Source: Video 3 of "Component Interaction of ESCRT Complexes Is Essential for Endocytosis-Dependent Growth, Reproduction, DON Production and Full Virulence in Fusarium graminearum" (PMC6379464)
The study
The authors test which ESCRT proteins (endosomal sorting complexes required for transport) bind each other, delete their genes one at a time, and examine growth, endocytosis, reproduction and plant infection. They also tag the proteins with GFP.

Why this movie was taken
It is one of six movies, one per tagged protein, from the localization part of the study. This one follows FgVps22, an ESCRT-II subunit. FgVps22-GFP is driven by its native promoter in the strain lacking the FgVPS22 gene. The view appears to be a single-panel confocal overlay of a conidium (asexual spore) on a transmitted-light (DIC) image. Green is FgVps22-GFP; red is most likely FM4-64, a lipophilic dye that stains plasma membrane and septa and is taken up by endocytosis towards endosomes and the vacuolar membrane; yellow is overlap. The video caption does not state the dye; this is inferred from the matching figure. The printed clock runs from 0 to 114.807 s. Scale bar 10 µm.

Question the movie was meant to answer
Where in the cell is FgVps22-GFP, how does it relate to the red-stained membranes, and does its position change over time?

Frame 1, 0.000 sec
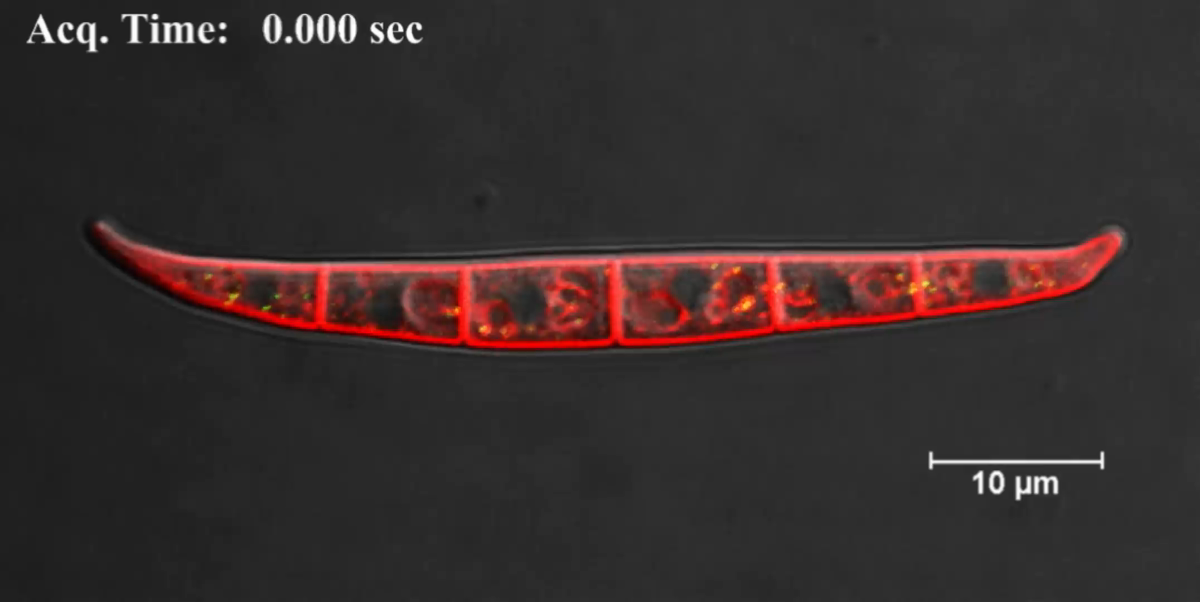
This conidium is a row of six cells divided by five septa, each running its own endocytic pathway. Plasma membrane is internalised into endosomes, which sort the cargo and finally fuse with vacuoles. Vps22 belongs to ESCRT-II, which in yeast shuttles between cytosol and endosome, binds ubiquitinated membrane proteins and starts assembly of ESCRT-III, the complex that buds cargo vesicles into the endosome to form a multivesicular body. Because FgVps22-GFP is the only copy here, under its own promoter, its pattern should approximate the native one. The movie asks whether it sits on endocytic membranes and whether those membranes move.

At the start, the dye, presumably FM4-64, labels the plasma membrane and septa strongly, and has also reached internal rings, probably vacuolar membranes, and small spots, so uptake is already well under way. FgVps22-GFP is concentrated in small puncta in all six cells, several of them beside the rings and some close to septa. Most overlap the dye, as expected of late endosomes near vacuoles, though a few in one end cell show mainly GFP. It is not evident along the plasma membrane or in the dark, dye-excluding round bodies, probably nuclei. A single frame cannot show whether the puncta are mobile.

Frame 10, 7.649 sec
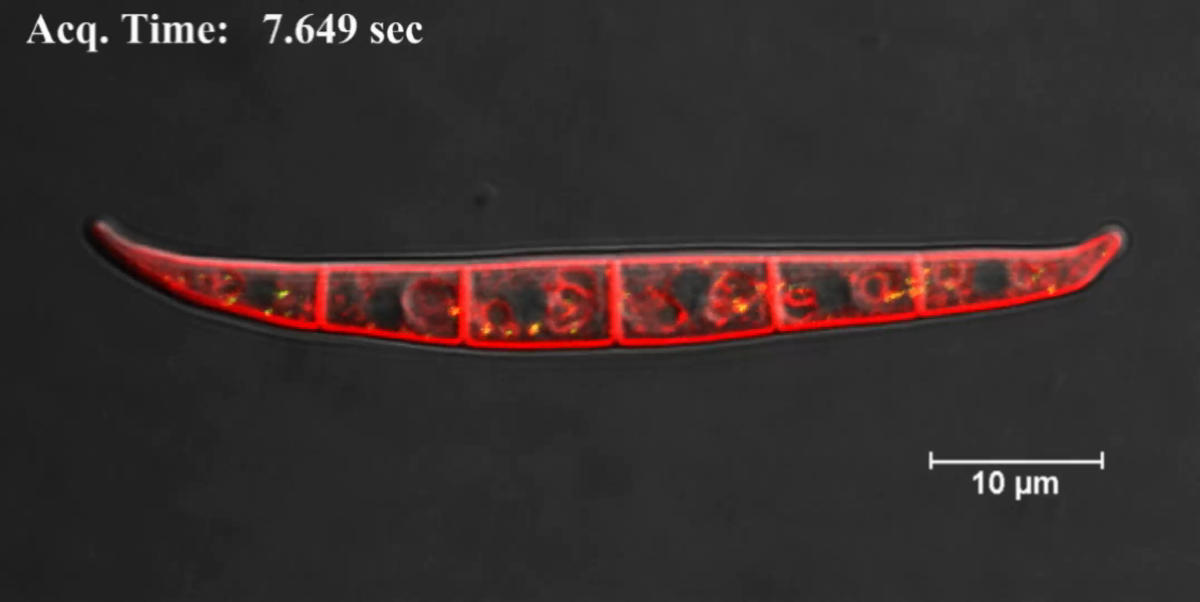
The Vps22-bearing endosomes are mobile, but mostly over short distances: within eight seconds the puncta rearrange in several cells, while the septa, cell outline and the single dark body in each cell stay put, so this is movement inside the cytoplasm rather than spore drift. In the fourth cell, counting from the end with the more strongly overlapping tip shadow, puncta scattered around the vacuole-like rings gather into a tighter cluster as the rings themselves change shape. In the third cell, three puncta along the lower side keep their places to within about 0.3 µm while the one beneath the dark body brightens strongly; the small ring beside them was already clear. At the septum before the last cell, the bright sixth-cell punctum is lost and GFP signal comes to lie over the septum itself, with more on the fifth-cell side. That could be an endosome in the septal pore, or puncta on both sides blurred together.

Most puncta still overlap the dye, so Vps22 seems to remain on endocytic membranes. In other filamentous fungi, early endosomes run along microtubules (PMC4148197); in yeast, downstream ESCRT proteins form weaker mobile spots and brighter, nearly static spots close to the vacuole (PMC5665648). These mostly local shifts resemble the second kind. With three time points, only puncta that hold their place can be followed, and others may have moved through focus or exchanged Vps22 with cytosol. Neither fusion nor completed crossing of a septum is shown.

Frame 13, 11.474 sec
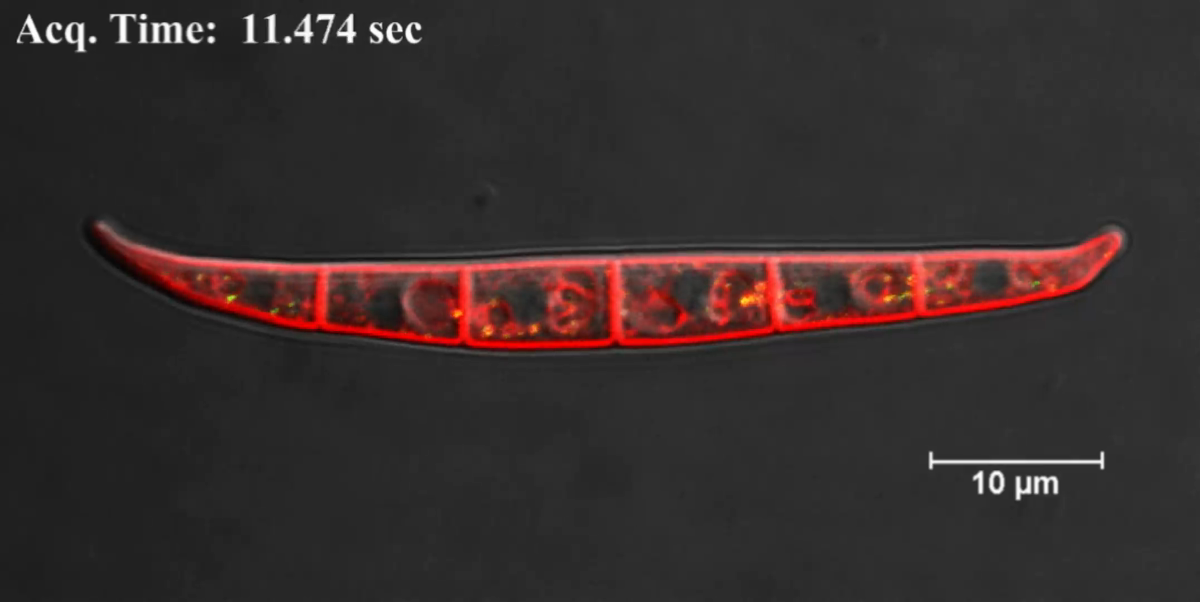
FgVps22-bearing endosomes behave differently from one compartment to the next: some stay anchored while others reposition. In the fourth cell, the cluster beside the vacuole-like ring becomes brighter and more compact and extends toward the septum shared with the fifth cell, its centre shifting about half a micrometre in about four seconds. The neighbouring ring now looks more like an open crescent facing the cluster. Endosomes may be congregating there, perhaps near a vacuole they will fuse with, but more Vps22 recruitment or movement into focus would also brighten the cluster, and no fusion is visible.

In the third cell, by contrast, the row of puncta along the lower side keeps nearly the same spacing beside the small ring, which suggests tethering or confinement. In the first cell, two bright puncta, one on the tip side of the dark body and one on the lower side, also hold their places, while a third beside the dark body dims as signal appears slightly less than a micrometre away. Most other puncta still overlap the dye, and none is seen to cross a septum. This mixture supports local, intermittent movement over sustained long-range transport.

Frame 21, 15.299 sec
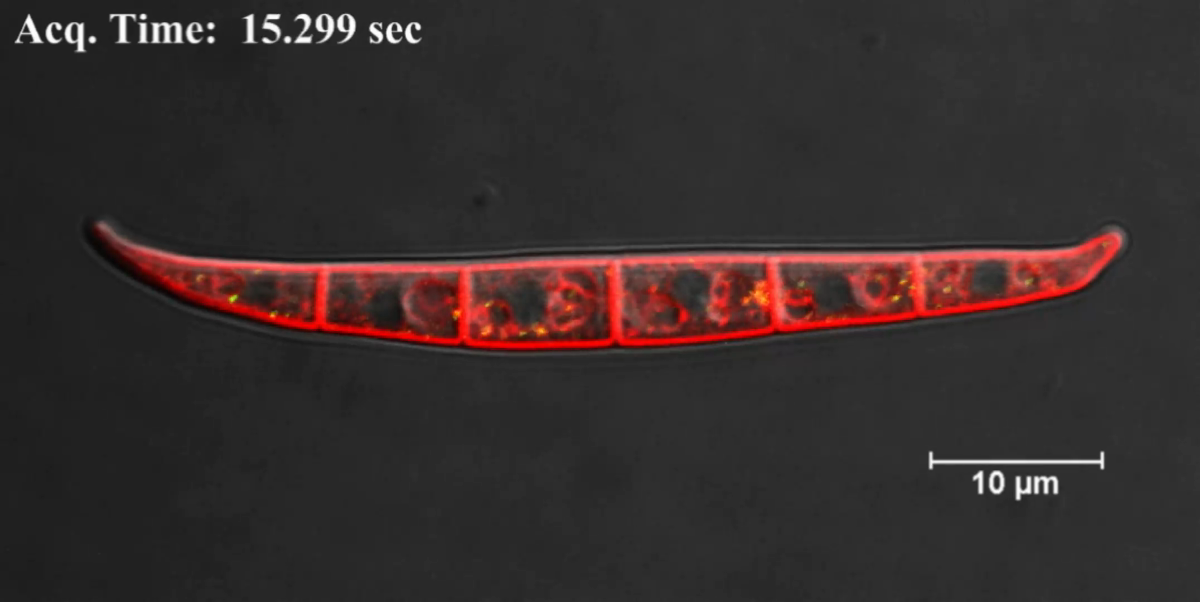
The Vps22-bearing endosomes of the fourth cell settle about half a micrometre closer to the septum shared with the fifth while their bright core breaks up. Within one acquisition step of about four seconds, the core resolves into several smaller dye-overlapping puncta and its peak dims, yet the group as a whole is packed more closely, not dispersed. The neighbouring crescent again looks more like an elongated ring. The members therefore seem to rearrange as the group moves away from the ring toward the septum, which does not look like steady progress toward fusion, though separation in depth could also break up the core.

In the third cell, the punctum beneath the dark body brightens and a fainter one appears beside it, while the row otherwise stays where it was. GFP signal at the rim of the small ring, faint a step earlier, is now clear. That contact could be docking or chance apposition; the steady row still fits confinement or loose tethering.

In the first cell, the lower-side punctum now overlaps the dye more strongly, so its GFP-dominant look probably did not mark a fixed, dye-free compartment; movement between channel scans could shift the overlap.

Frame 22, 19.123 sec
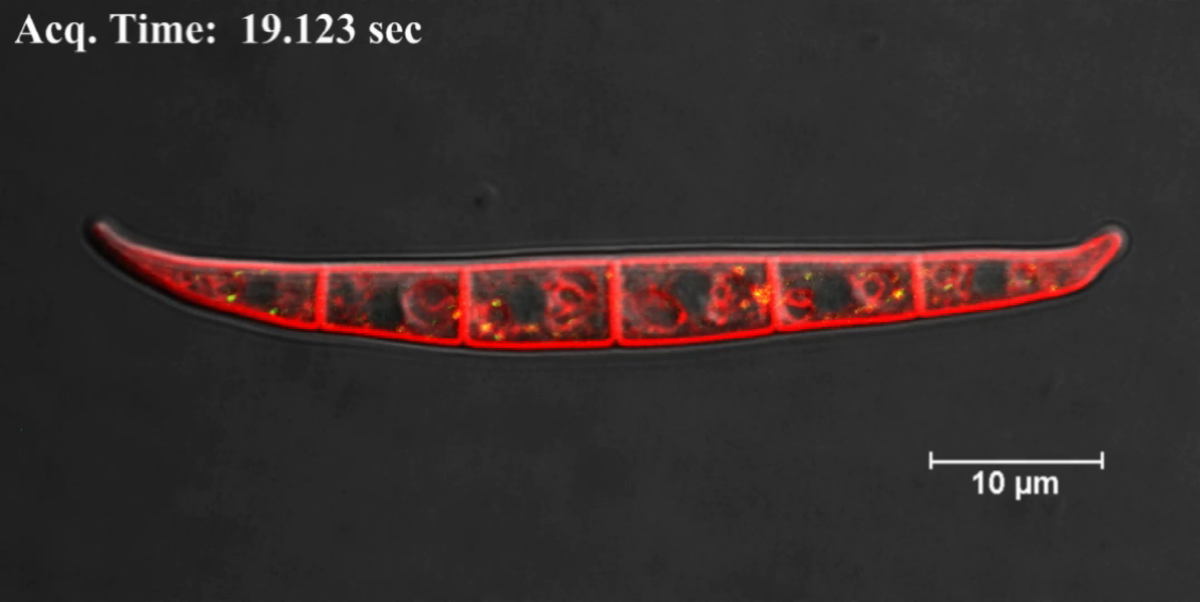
Vps22-bearing endosomes now spread out again around the vacuole-like rings of the fourth cell. The group beside the septum shared with the fifth cell still holds its brightest mass there, but a dye-overlapping punctum now lies apart from it, nearer the upper side. It may have left the group or come into focus. At the other end of that cell, the partial ring has become a broad, nearly complete oval, with no Vps22 cluster evident on it. The vacuole may be reshaping or rolling through the focal plane; one section cannot show growth or fusion.

In the third cell, Vps22-GFP remains at the rim of the small ring and is brighter there, so the contact has lasted at least one more acquisition step, making docking somewhat more plausible than chance apposition. GFP spots within the larger ring complex have faded, through movement out of focus or release of Vps22.

The first cell's lower-side punctum looks GFP-dominant again without having moved, so its dye overlap fluctuates between scans rather than signalling maturation.

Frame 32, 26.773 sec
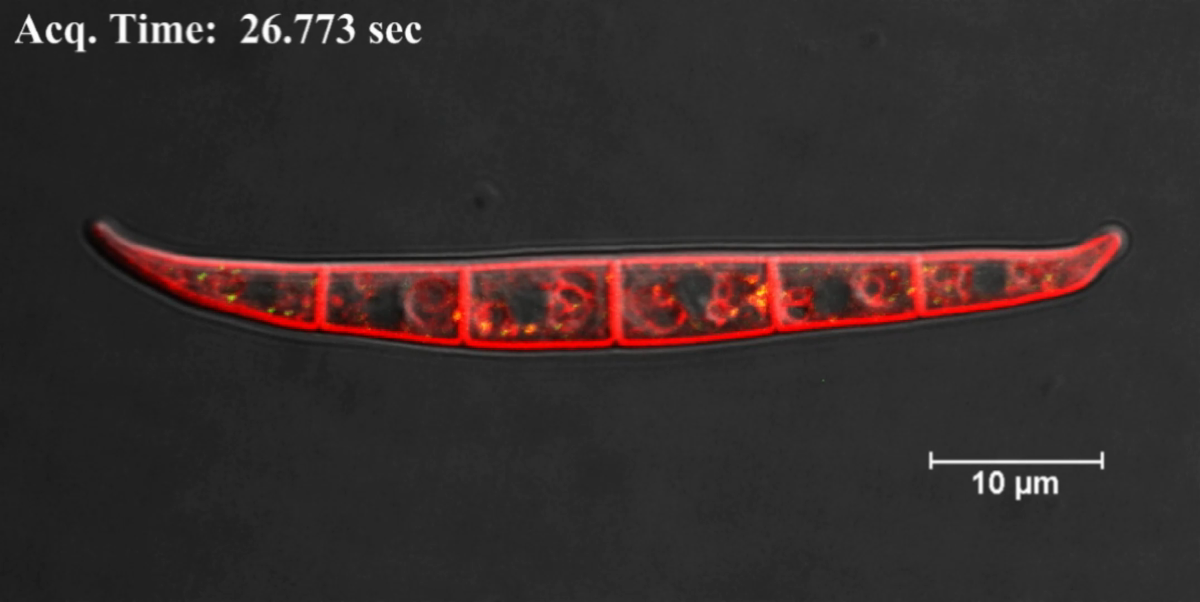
FgVps22-bearing endosomes keep returning to a few favoured sites while the membranes around them remodel. In the fourth cell, the group beside the septum shared with the fifth cell first thins to a narrow, dye-overlapping patch, then broadens and brightens again within about eight seconds. Its core has now broken up and re-formed in the same place, so this looks like a lasting gathering zone with changing membership, though focus shifts could contribute. At the cell's other end, the broad oval first shows a smaller dark lumen with dense dye beside it, then mainly curved membrane low in the cell. A vacuole is probably deforming or rolling through the section; fission cannot be confirmed.

In the third cell, the puncta still line the lower side at the same places. The small ring keeps its dark lumen, but the Vps22 spot at its rim fades and is gone by the last scan, so that contact lasted only about four scans and did not leave the ring coated with Vps22. Undocking, Vps22 release or loss of focus would all fit. In the fifth cell, the larger ring stays in place with fewer bright puncta beside it, consistent with Vps22 release or endosomes leaving focus.

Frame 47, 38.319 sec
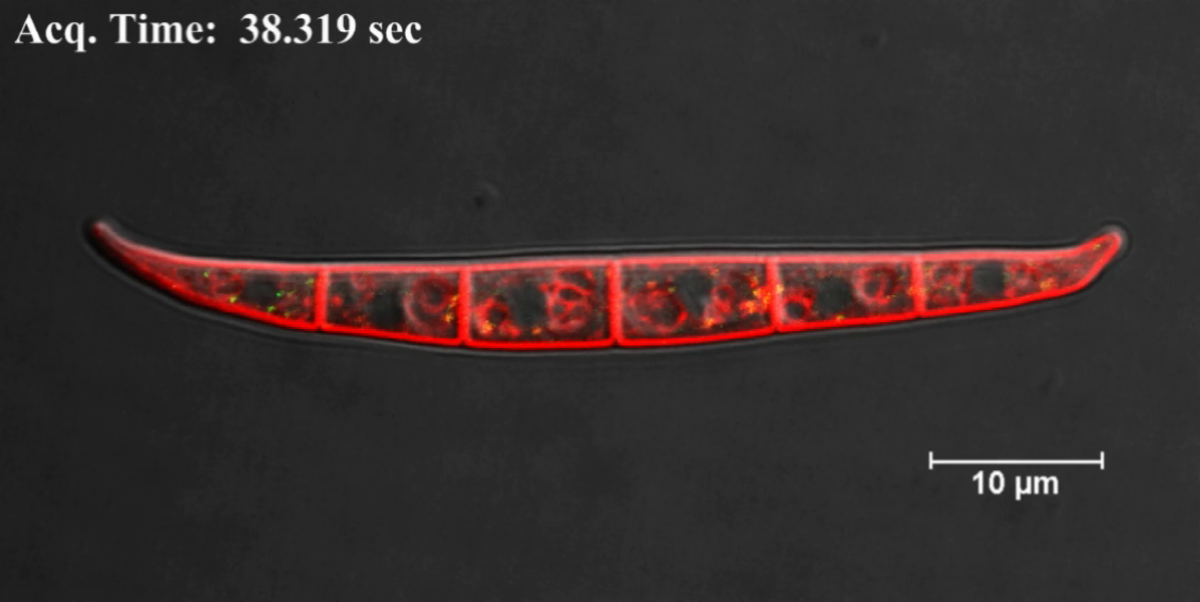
FgVps22-bearing endosomes change brightness more than position during this interval. In the first cell, the two brightest GFP-dominant puncta, one on the tip side of the dark body and one along the lower side, hold their places to within about 0.3 µm, and another stays farther toward the tip. Additional puncta beside the dark body and near the septum shared with the second cell make the septal half look fuller. They may be arrivals, newly recruited Vps22 or spots entering focus; no directed run is shown.

In the third cell, the puncta along the lower side first brighten at their existing sites, then become fewer and dimmer, while the small ring stays clear. Fading in place suggests Vps22 release or loss of focus more than travel. In the second cell, the single punctum beside the septum shared with the third becomes a short row along that septum.

The fourth-cell group persists near the septum shared with the fifth, loosening and dimming along the adjacent ring, which supports a lasting gathering zone. No punctum visibly crosses a septum.

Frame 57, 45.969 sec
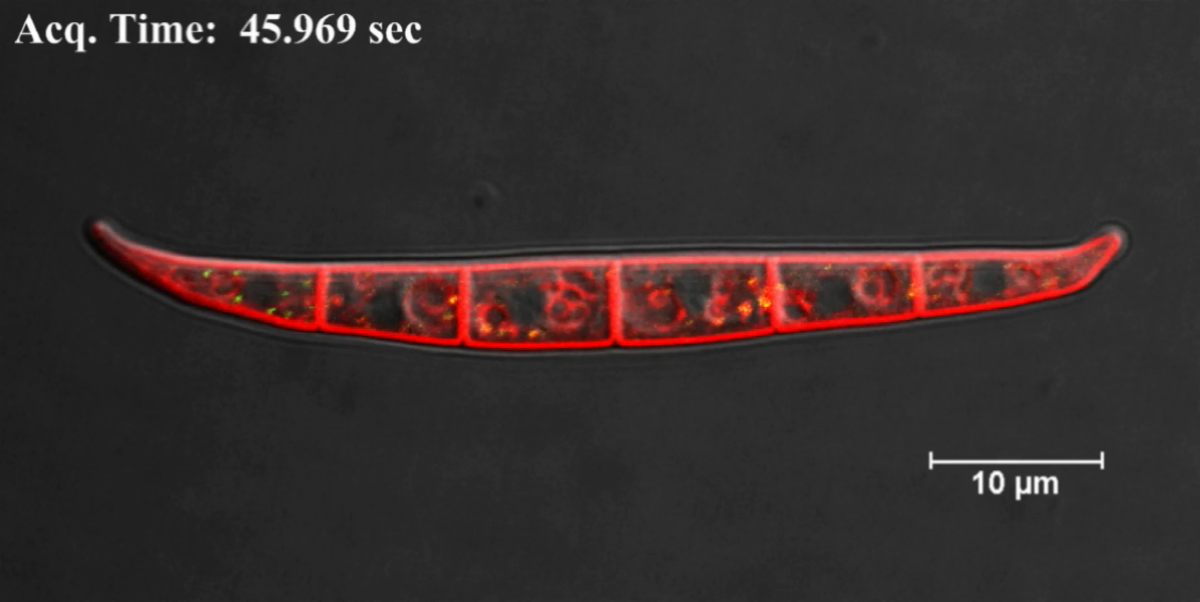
FgVps22-bearing endosomes keep shuffling around persistent sites. In the fourth cell, the group near the septum shared with the fifth separates into several bright, dye-overlapping puncta, one toward the upper side, and stays separated about four seconds later, when the brightest lies right against the septum. A small ring is clear beside this group, perhaps a vacuole or ring-shaped endosome. Just across the septum, a punctum on the fifth-cell side keeps its place.

In the third cell, the small ring stays distinct through both steps with Vps22 spots at its lower edge, and the punctum beneath the dark body barely moves while brightening. This favours local confinement, probably by tethering or crowding, though docking remains unproven. A spot in the upper corner beside the fourth-cell septum brightens and then dims at the same place, without crossing.

In the first cell, the punctum on the tip side of the dark body shifts only about 0.4 µm and loses much of its dye overlap, while the lower-side punctum stays put. The small shift may have carried it away from neighbouring dyed membrane.

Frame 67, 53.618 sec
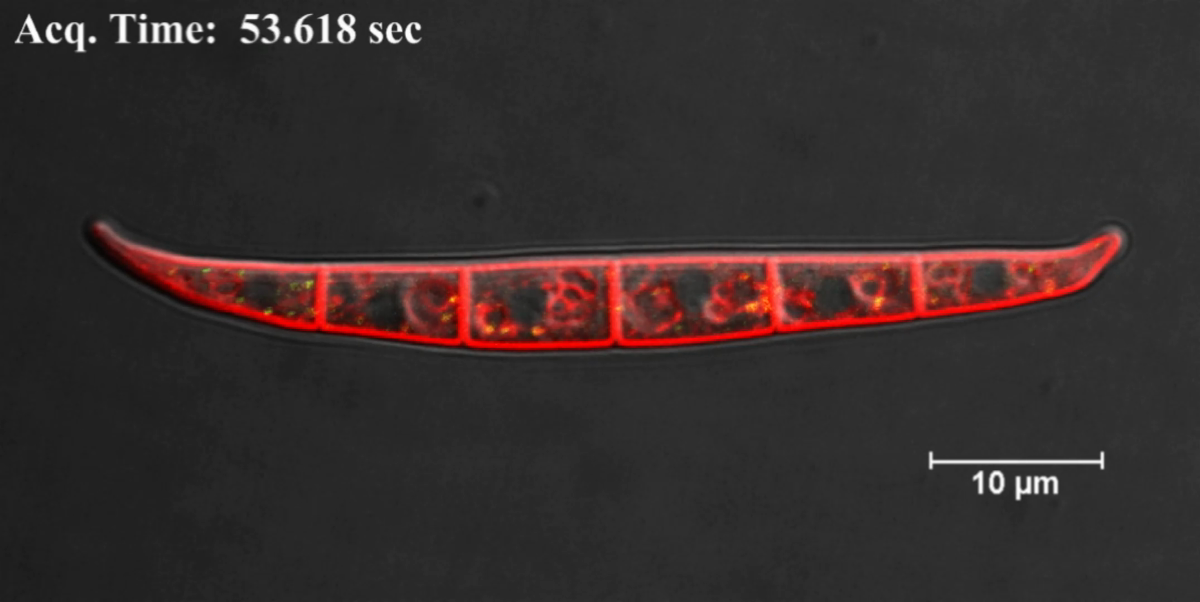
FgVps22-bearing endosomes now gather around the vacuole-like ring of the fifth cell. At the start of the interval, this round ring has few bright puncta on it, and GFP is concentrated beside the septum shared with the sixth cell. About four seconds later that septal group has largely faded, and dye-overlapping puncta sit above and below the ring. The lower one is still there, and brighter, in the next scan, while the ring narrows. Endosomes may have moved the roughly 2 µm from septum to ring, but new Vps22 recruitment or entry into focus would look the same. Their return shows that the earlier loss of puncta beside this ring was not lasting. Contact over two scans is compatible with docking, but no fusion is seen.

In the fourth cell, the gathering zone tightens, then stretches into a band between the adjacent small ring and the septum, so it persists while rearranging. The third cell's lower puncta shift only slightly, supporting confinement.

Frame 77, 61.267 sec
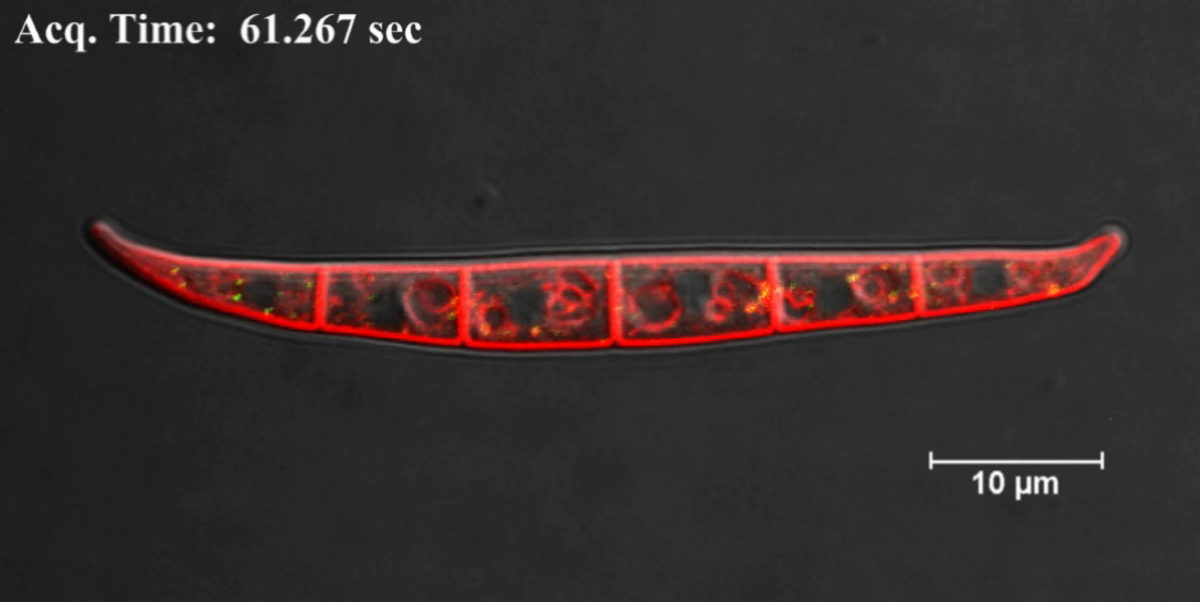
FgVps22-bearing endosomes swap positions around vacuole-like compartments that now look rounder. In the fourth cell, the broad, vague oval near the septum shared with the third resolves over two scans into a smaller, well-defined ring. The rings at the other end also separate into two adjoining profiles. Vacuoles may be rounding up or rotating into the section; dye alone cannot separate these. The gathering zone there draws tight against the septum shared with the fifth cell, again without losing its site.

In the fifth cell, the bright punctum below the ring is gone by the last scan while others remain above and beside the ring, so that contact was brief and docking is less likely. In the third cell, puncta under the small ring first brighten and then dim without leaving their sites, and the one below the dark body keeps both place and most of its brightness. Dimming in place suggests Vps22 release or loss of focus, and remains compatible with tethering. In the first cell, puncta brighten farther toward the tip, but the two persistent ones beside and below the dark body stay within about half a micrometre, so most of that cell's change is not bulk back-and-forth transport.

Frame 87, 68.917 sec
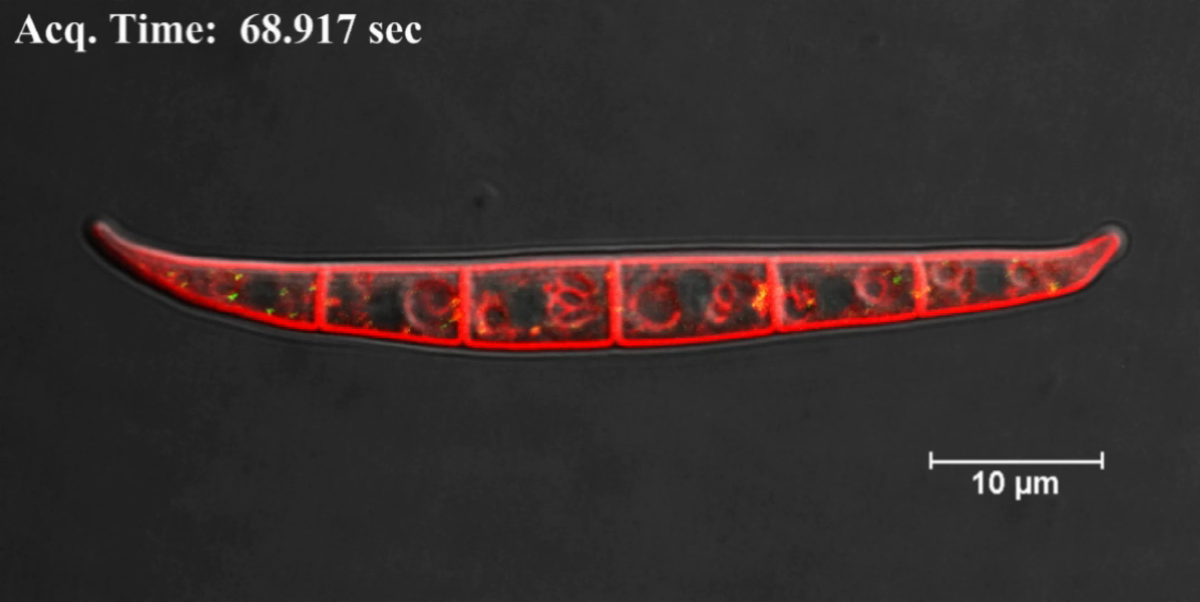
FgVps22-bearing endosomes exchange places around the fifth cell's vacuole-like ring, while the fourth cell's gathering zone holds. In the fifth cell, the bright, dye-overlapping punctum between the dark body and the ring is gone within one four-second step. GFP-dominant puncta then appear on the ring's other side, and at least one remains in the next scan. Endosomes may have moved around the ring, but Vps22 release and new recruitment, or focus changes, fit equally well.

Beside the septum shared with the sixth cell, a punctum on the fifth-cell side shifts about 0.4 µm and one scan later lies over the septum, with weaker signal reaching just beyond it. Signal also lay over this septum near 8 s, at about the same mid-height, where a septal pore would be expected. An endosome may be sitting in or beside the pore, but the sixth cell already had puncta there, so crossing is unproven.

In the fourth cell, the group compacts into a band against the septum shared with the fifth, then loosens slightly toward the two adjoining rings. Those rings keep their arrangement, so the endosomes regroup without matching vacuole remodelling.

